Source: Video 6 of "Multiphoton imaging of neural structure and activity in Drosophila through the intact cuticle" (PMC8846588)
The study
The authors develop ways to image the adult Drosophila brain by 2- and 3-photon microscopy without opening the head, and test them for structural and functional imaging.

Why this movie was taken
It belongs to the long-term imaging test. A male fly (20XUAS-IVS-GCaMP6s; Mef2-GAL4) expresses the calcium sensor GCaMP6s in mushroom body Kenyon cells; it is head-fixed with the head semi-compressed against a coverslip, and imaged by 2-photon excitation at 920 nm. It is fed before the first trial. Each trial is about 60 s mineral-oil air, 3 s apple cider vinegar odor, then 60 s mineral-oil air; trial blocks repeat every 4 h. Top left: side camera view of the fly, labelled as not synced. Bottom left: GCaMP6s image with dotted outlines of γ-lobe compartments γ2 to γ5; the colour scale is not stated. Right: ΔF/F trace per compartment; the shaded band at about 60 s marks odor; the red line apparently marks current time. Labels give seconds within a trial and the hour (0 at first, 12 at last). Playback 10×. Scale bar 50 µm.

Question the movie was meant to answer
How do calcium signals in the γ-lobe compartments behave around the odor pulse, and how do they compare between time points in the same fly?

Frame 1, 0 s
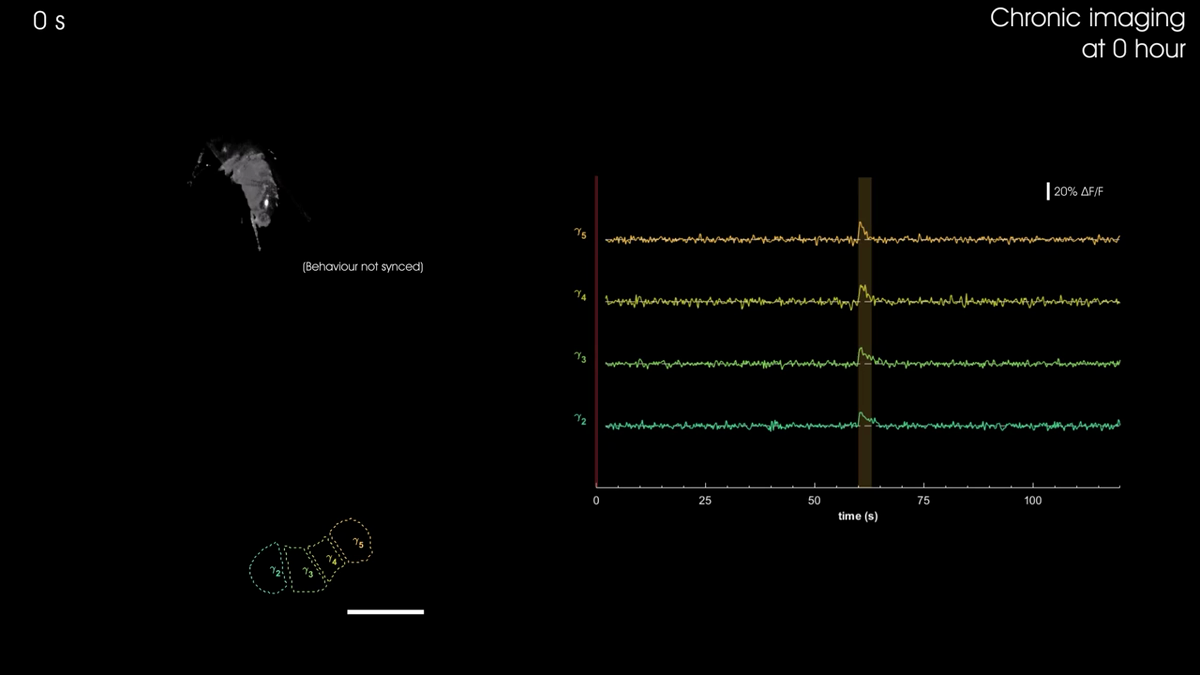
The γ-lobe is at rest here, in the clean-air period before odor. It is built from parallel axons of γ Kenyon cells, the mushroom body's intrinsic neurons. Known anatomy has each axon running through successive compartments, of which γ2 to γ5 are outlined; each compartment has its own dopaminergic inputs and output neurons (PMC4273437). Odor normally travels from antennal receptor neurons through projection neurons to Kenyon cells, where high thresholds and APL feedback inhibition keep firing sparse. Spikes let calcium into the axons, and GCaMP6s brightens, so each compartment's signal pools many axons.

The experiment asks whether 3 s of vinegar evokes this calcium response, how alike it is across compartments, and whether it persists over hours in one intact, recently fed fly.

The whole calcium image is blank at 0 s. The traces start about 2 s later, so this blank view need not mean silent axons. The whole trial is already plotted: baselines stay nearly flat, then all four compartments rise together at odor onset, by about 15–20% ΔF/F, slightly less in γ2. They decline largely during the pulse, probably through receptor adaptation and inhibition, though GCaMP6s kinetics blur the timing. The unsynced fly view cannot link posture to calcium.

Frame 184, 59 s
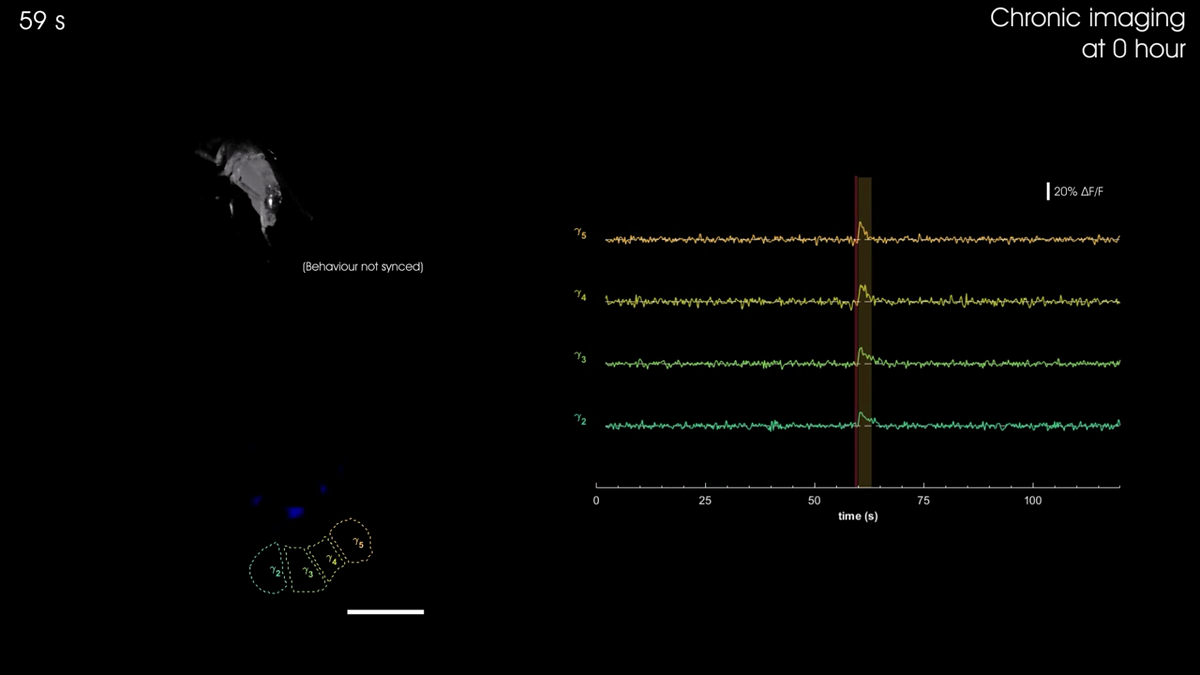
The γ Kenyon cells stay at rest through the clean-air period, and at 59 s they are about to meet the vinegar. All four compartments hold near baseline with only small fluctuations. A brief wobble in γ2 near 40 s swings about 3% both up and down and is not shared by its neighbours, so it is more likely noise or slight movement than a calcium transient.

This quiet fits other work showing that Kenyon cells fire very little without odor. Probably their high thresholds and APL inhibition keep ongoing projection-neuron input from recruiting many of them. ΔF/F would still hide steady calcium, and pooling could hide a few active axons.

Faint specks come and go along a strip just beside the outlines that has the outlines' own shape, so the outlines seem to be a key drawn next to the lobe rather than over it. Near 10 s the specks briefly join into patches along much of this strip, yet the traces rise there by only 1–3%, no more than their usual fluctuation, so noise, slight brain movement or sparse spontaneous spiking all remain possible. The fly moves its legs, but the unsynced view cannot test whether movement affects γ-lobe calcium.

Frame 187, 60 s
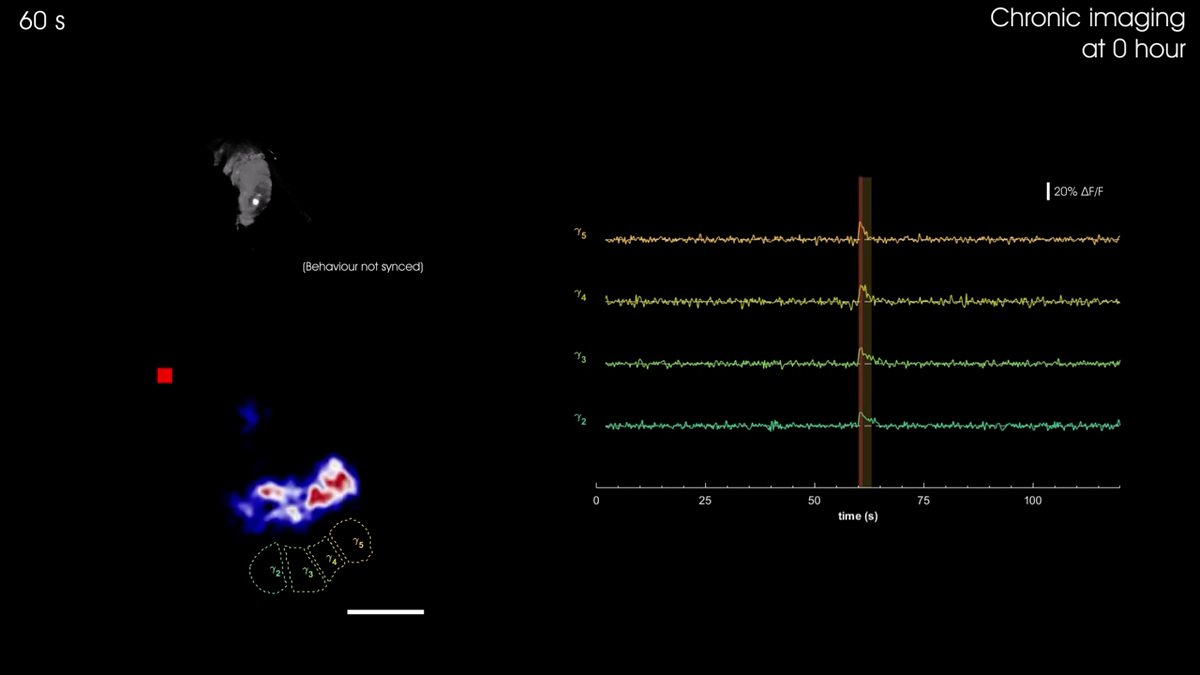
Vinegar has now recruited the γ Kenyon cells: calcium rises along the whole lobe as a continuous band, just as all four traces climb from the marker and crest about 0.6 s later. Such speed fits spikes sweeping down the axons and opening voltage-gated calcium channels; known work shows vinegar activating several glomeruli (PMC4531282), whose converging projection-neuron input can overcome Kenyon cells' high thresholds.

The band repeats the shape of the γ2–γ5 outlines beside it, which allows the compartments to be read off. γ4 and γ5 respond most strongly, while γ3 and γ2 are patchier and weaker toward γ2. Because the same axons cross every compartment, this gradient may reflect local dopaminergic modulation or inhibition, but uneven depth or labelling could also produce it. The patchiness probably reflects a subset of active axons, plus noise.

A separate patch beyond the γ2 end lights up at the same moment, where almost nothing stood before. It lies where the vertical lobe should be. Adult γ axons do not enter that lobe (PMC4273437), so vinegar probably recruits α/β or α′/β′ Kenyon cells too.

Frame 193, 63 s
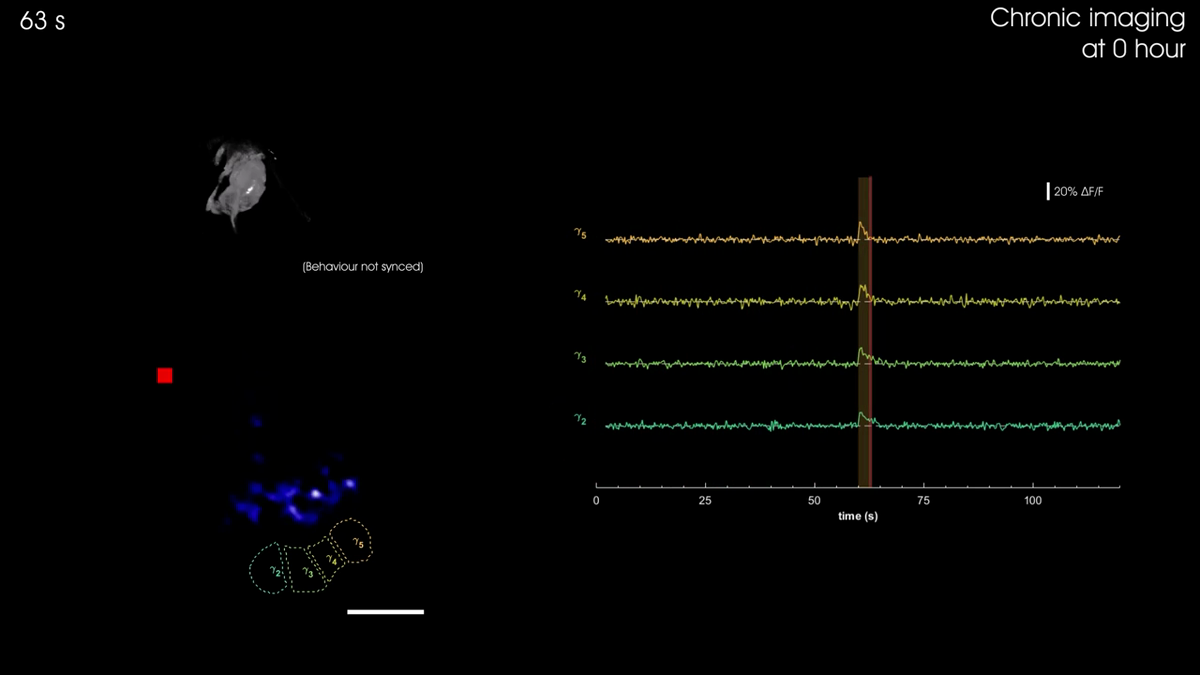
The γ Kenyon cells cannot sustain their response: calcium falls while vinegar is still being delivered. Within about a second the continuous band breaks into scattered patches, and by 63 s, at the end of the pulse, only weak signal and a few brighter spots remain. The patch in the probable vertical lobe shrinks over the same seconds. GCaMP6s releases calcium slowly, so spiking probably dropped even earlier. Known contributors are receptor adaptation, depression at receptor-to-projection-neuron synapses, and GABA feedback from APL. Such a response signals odor arrival more than its continued presence.

The decline is uneven. γ5 falls to half its peak by about 61.4 s, γ4 and γ3 only by about 61.9 s, and γ5 is almost back to baseline by 63 s, whereas γ3 and γ2 keep a tail of about 4% until about 65 s, clearly above their baseline fluctuation. Differences in depth or labelling would mainly scale the response, so this timing difference favours local inhibition, modulation or calcium clearance; in other work APL can inhibit Kenyon cells differently in different compartments (PMC7541083). The remaining spots may be boutons with residual calcium, but this resolution cannot establish that.

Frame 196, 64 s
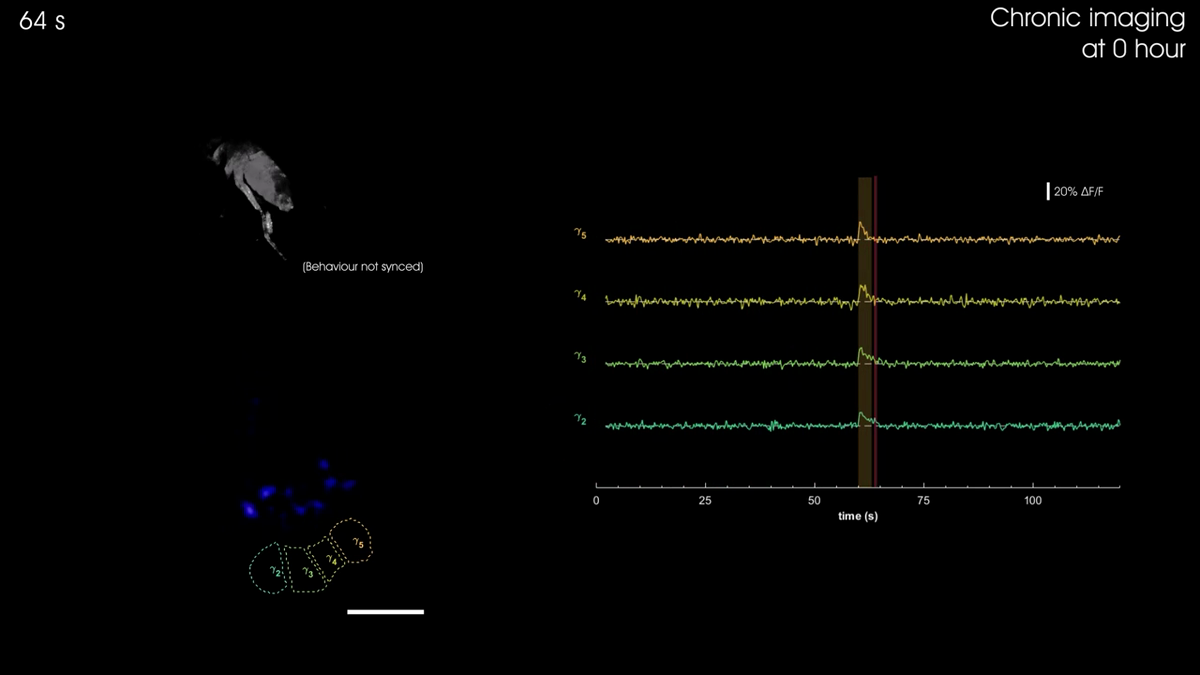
The γ Kenyon cells go on returning to rest as vinegar gives way to clean air (the odor marker is now off), with no second calcium rise at odor offset. In other work, some olfactory neurons fire when an odor ends. Here, any such cells are too few or too weak to lift the pooled signal, so the lobe mainly reports vinegar's arrival.

What calcium remains is faint and broken into spots. The brightest, toward γ2, lie roughly where signal already stood at 63 s, matching the small tails in the γ2 and γ3 traces, while γ4 and γ5 are near baseline. Probably few new spikes are arriving, and the axons are pumping out calcium while GCaMP6s slowly releases what it bound.

The brightest spots at 63 s, nearer γ4 and γ5, have faded or been replaced by others within a second, so the earlier suggestion of boutons holding residual calcium is weakened there; noise near the display threshold is likelier.

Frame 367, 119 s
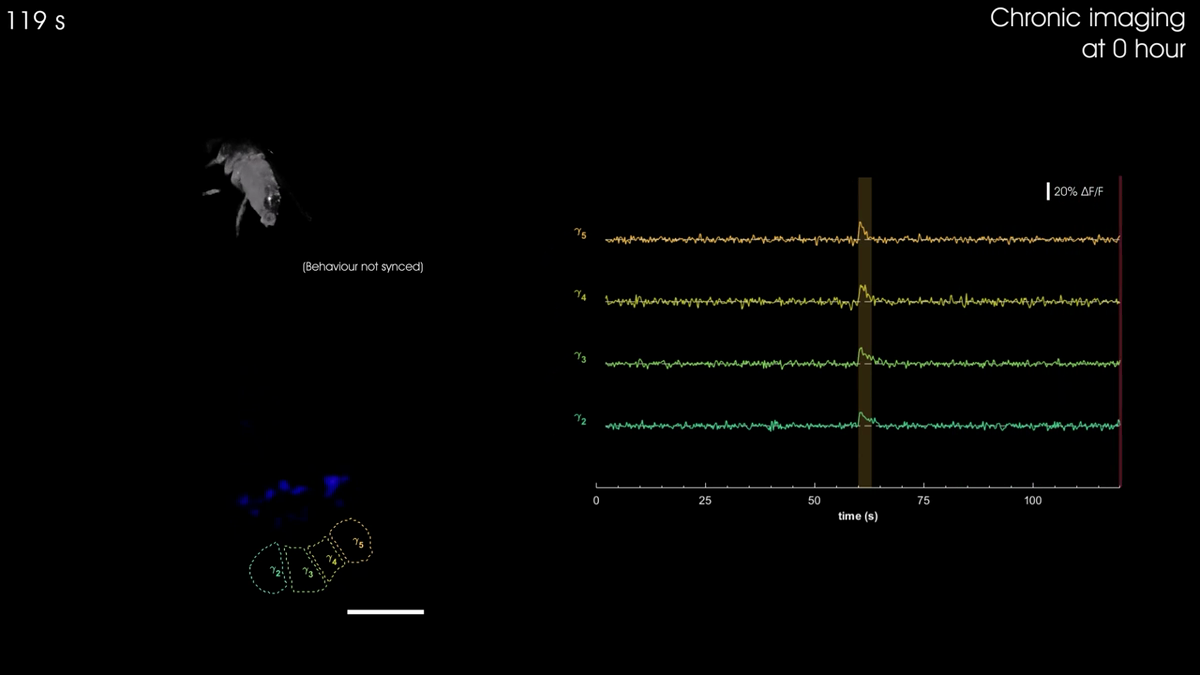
The γ Kenyon cells remain at rest through the clean air after vinegar. All four compartments stay near baseline to the end of the trial, with no delayed or rebound response. The brief pulse therefore leaves no lasting rise in pooled axonal calcium, as expected once spiking stops and pumps restore resting levels. Synaptic changes could still persist unseen, because this sensor reports calcium rather than synaptic strength.

Faint spots along the lobe nearly vanish, then return in shifting positions, notably near 101 s and 119 s, without a matching rise shared by the traces. They probably reflect imaging noise or slight brain movement, though sparse spontaneous spiking is possible. Since these late spots are about as extensive as those at 64 s, the earlier note read too much into that image as residual calcium; the small γ2 and γ3 tails in the traces are the better evidence.

The fly still moves its legs, so it is alive and active, but this unsynced view cannot be tied to the flicker. The flat recovery gives a clean 0-hour reference for later trials.

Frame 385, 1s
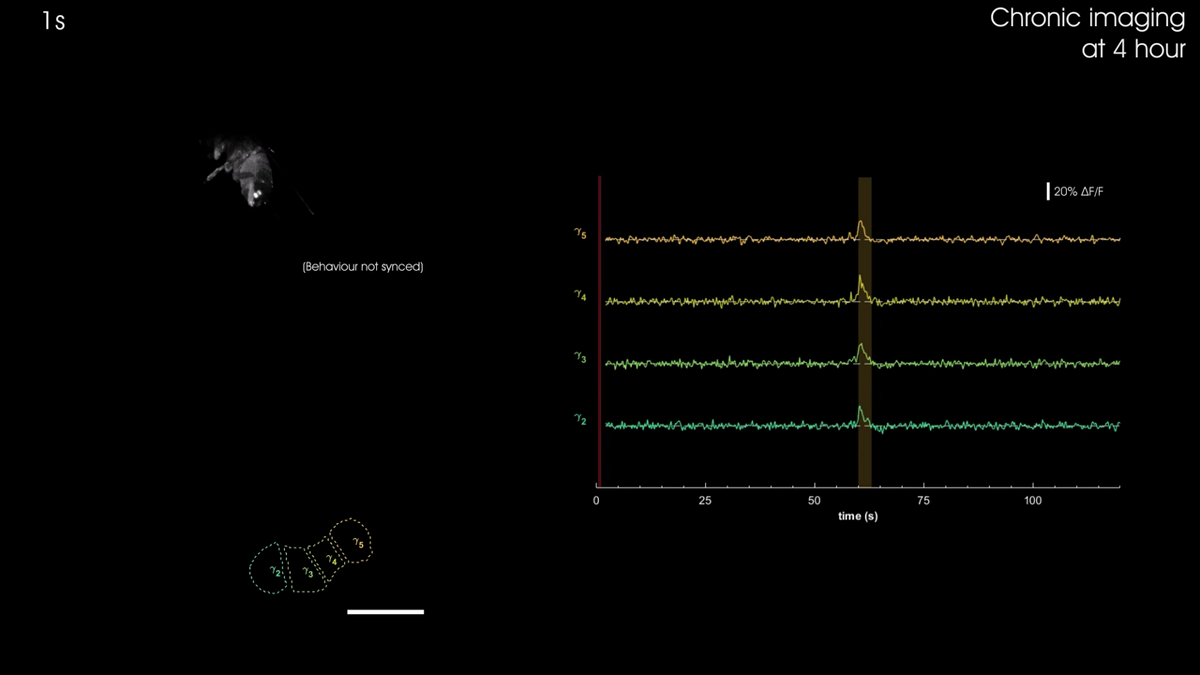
The same γ Kenyon cells still answer vinegar 4 h later: the new trial's traces, already plotted in full, are nearly flat until all four compartments rise together around the odor pulse. The olfactory pathway and the axons' calcium entry and clearance therefore remain functional, with no sign of a weakened response from photodamage or head compression.

The peaks look slightly larger than at 0 h, roughly 20–30% ΔF/F, most clearly in γ4 and γ2. Growing hunger could contribute, since starvation is known to change sensitivity to vinegar (PMC4531282), but circadian state, trial variability or altered baseline fluorescence are equally possible.

The γ2 and γ3 tails after the pulse do not recur. Within the pulse, however, γ5 again falls ahead of γ3 and γ4, standing near 4% at 62 s when they are still near 10%, so a compartment difference in inhibition or clearance remains plausible. A small rise of 2–4% starts about 2 s before the odor marker in all four compartments, most sustained in γ3; early odor, an airflow cue, spontaneous activity or movement could cause it. The calcium image is blank at 1 s, as at the first trial's start, so it cannot establish silence.

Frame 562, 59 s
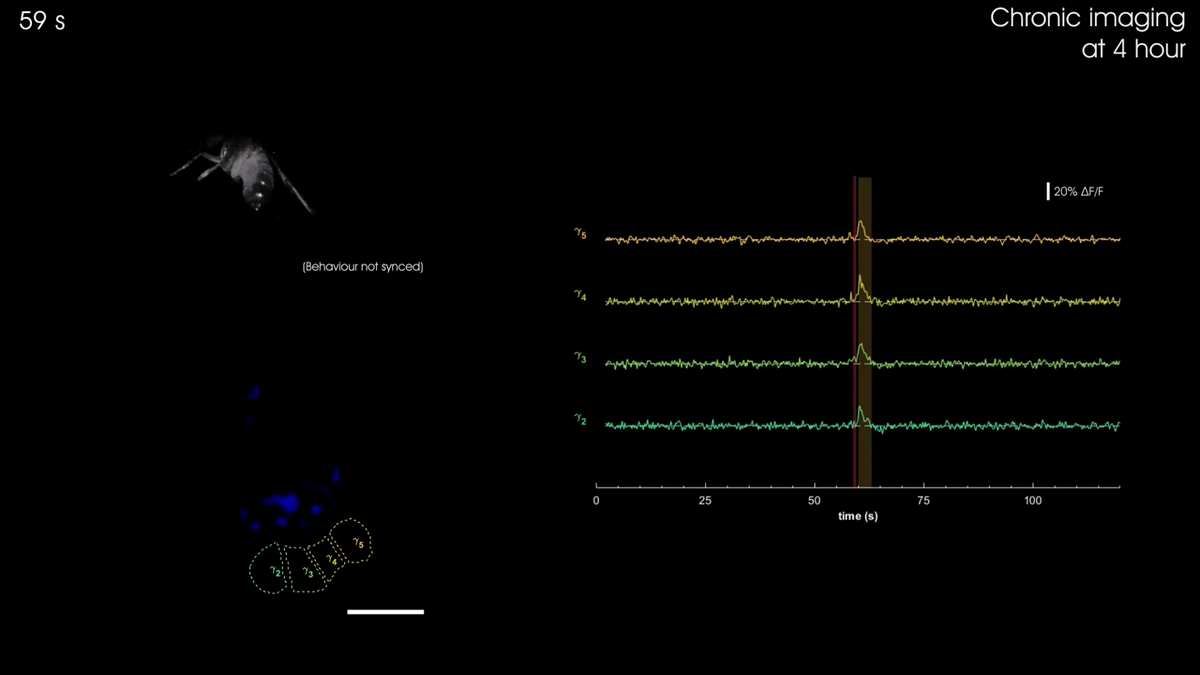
The γ Kenyon cells again stay quiet through most of the clean-air period, four hours into the session. Specks come and go in shifting places along the lobe, once near 19 s along most of it, while the traces stay near baseline. Pooled spontaneous activity therefore has not visibly increased, as might be expected if light damage or compression were making the axons hyperexcitable. ΔF/F would still hide a slow change in resting calcium or sensor level.

Just before the odor marker, the lobe does seem to stir. The patch around γ2–γ3 at 59 s would not stand out from the earlier flicker by itself, but the traces rise by 3–4% on average over the last two seconds: γ5 and γ4 make brief bumps near 58 s, and γ3 climbs steadily to about 7%. A weak calcium rise shared by many axons is therefore likelier than noise, perhaps because a little vinegar or an airflow change arrives early; anticipation cannot be inferred from one trial. Faint spots away from the γ-lobe lie in the probable vertical lobe. The fly's legs still move, but with unsynced video they cannot explain the rise.

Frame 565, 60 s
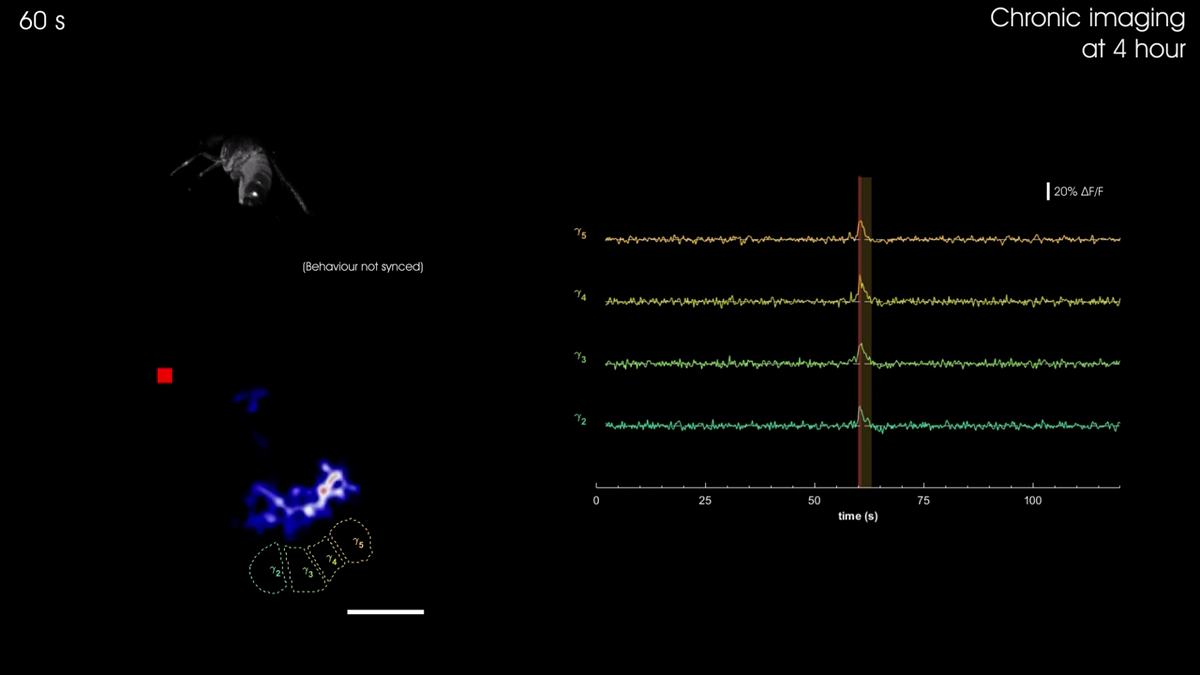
Vinegar again recruits the γ Kenyon cells along the whole lobe within about a second, four hours after the first trial. Scattered spots join into a branching band as all four traces climb, so the path from antenna to axonal calcium entry still works at similar speed. The patch seen at 59 s lies within this band, which fits an early start to the odor response.

As at 0 h, the strongest signal is around γ4–γ5 and weakens toward γ2. Such a repeat suggests a stable feature of this lobe or view. In the traces γ4 peaks highest, near 25–29% ΔF/F, while the other three reach about 20–22%. γ2 thus no longer lags γ3 and γ5, although its image is still the weakest, so baseline brightness or depth probably shapes the image, whose scale is unstated, and local modulation explains at most part of the gradient.

The probable vertical lobe begins to respond as well: its patch, marked at 59 s only by a few spots, grows several-fold, as it did with vinegar at 0 h.

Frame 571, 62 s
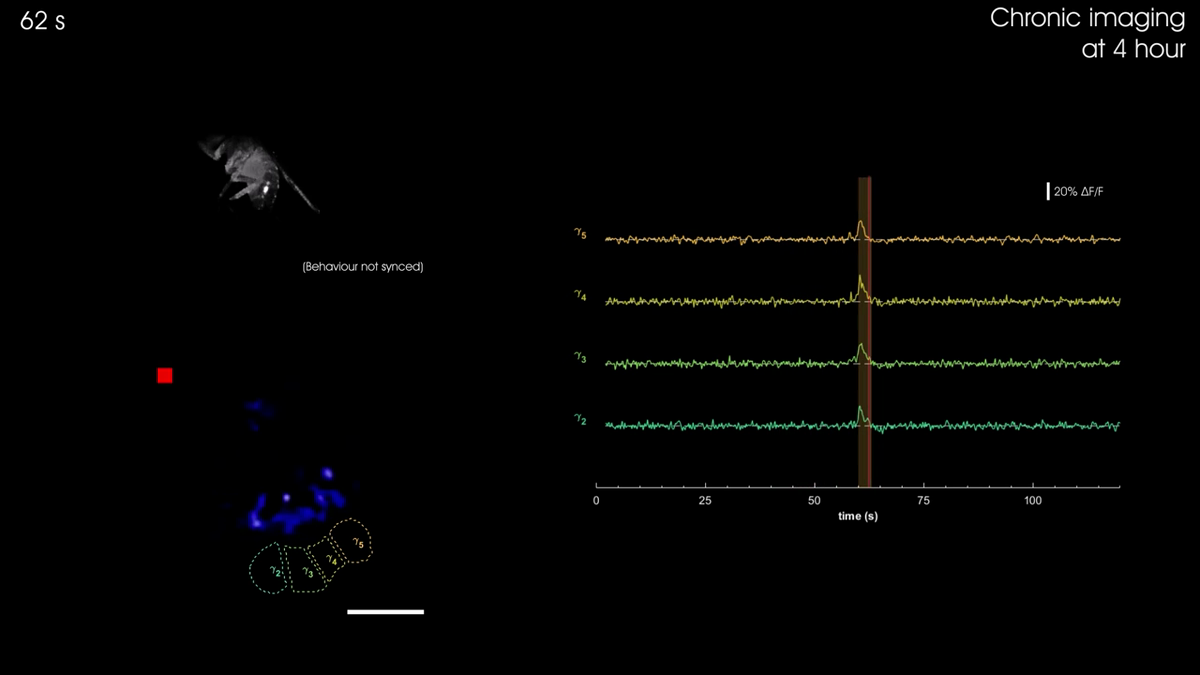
The γ Kenyon cells' calcium response peaks and collapses while vinegar is still flowing, so four hours on they still mainly signal the odor's arrival. Near 61 s calcium is high along the whole lobe, strongest through γ3–γ5 and weaker at γ2; by 62 s only faint fragments remain and all four traces are falling back toward baseline. The display threshold probably exaggerates the collapse, but since GCaMP6s decays slowly, spiking must have dropped early. This repeats the 0 h course, as expected if adaptation, synaptic depression and APL feedback remain intact.

The patch beyond the γ-lobe lengthens into a column reaching toward the γ2 end near 61 s, then fades with the lobe. It is about three times as extensive as at 0 h, in step with the larger γ peaks. Its position fits the vertical lobe, where α/β and α′/β′ Kenyon cells send branches, so vinegar probably recruits other Kenyon cell classes too. Its weaker signal could reflect sparser firing or a poorer focal plane.

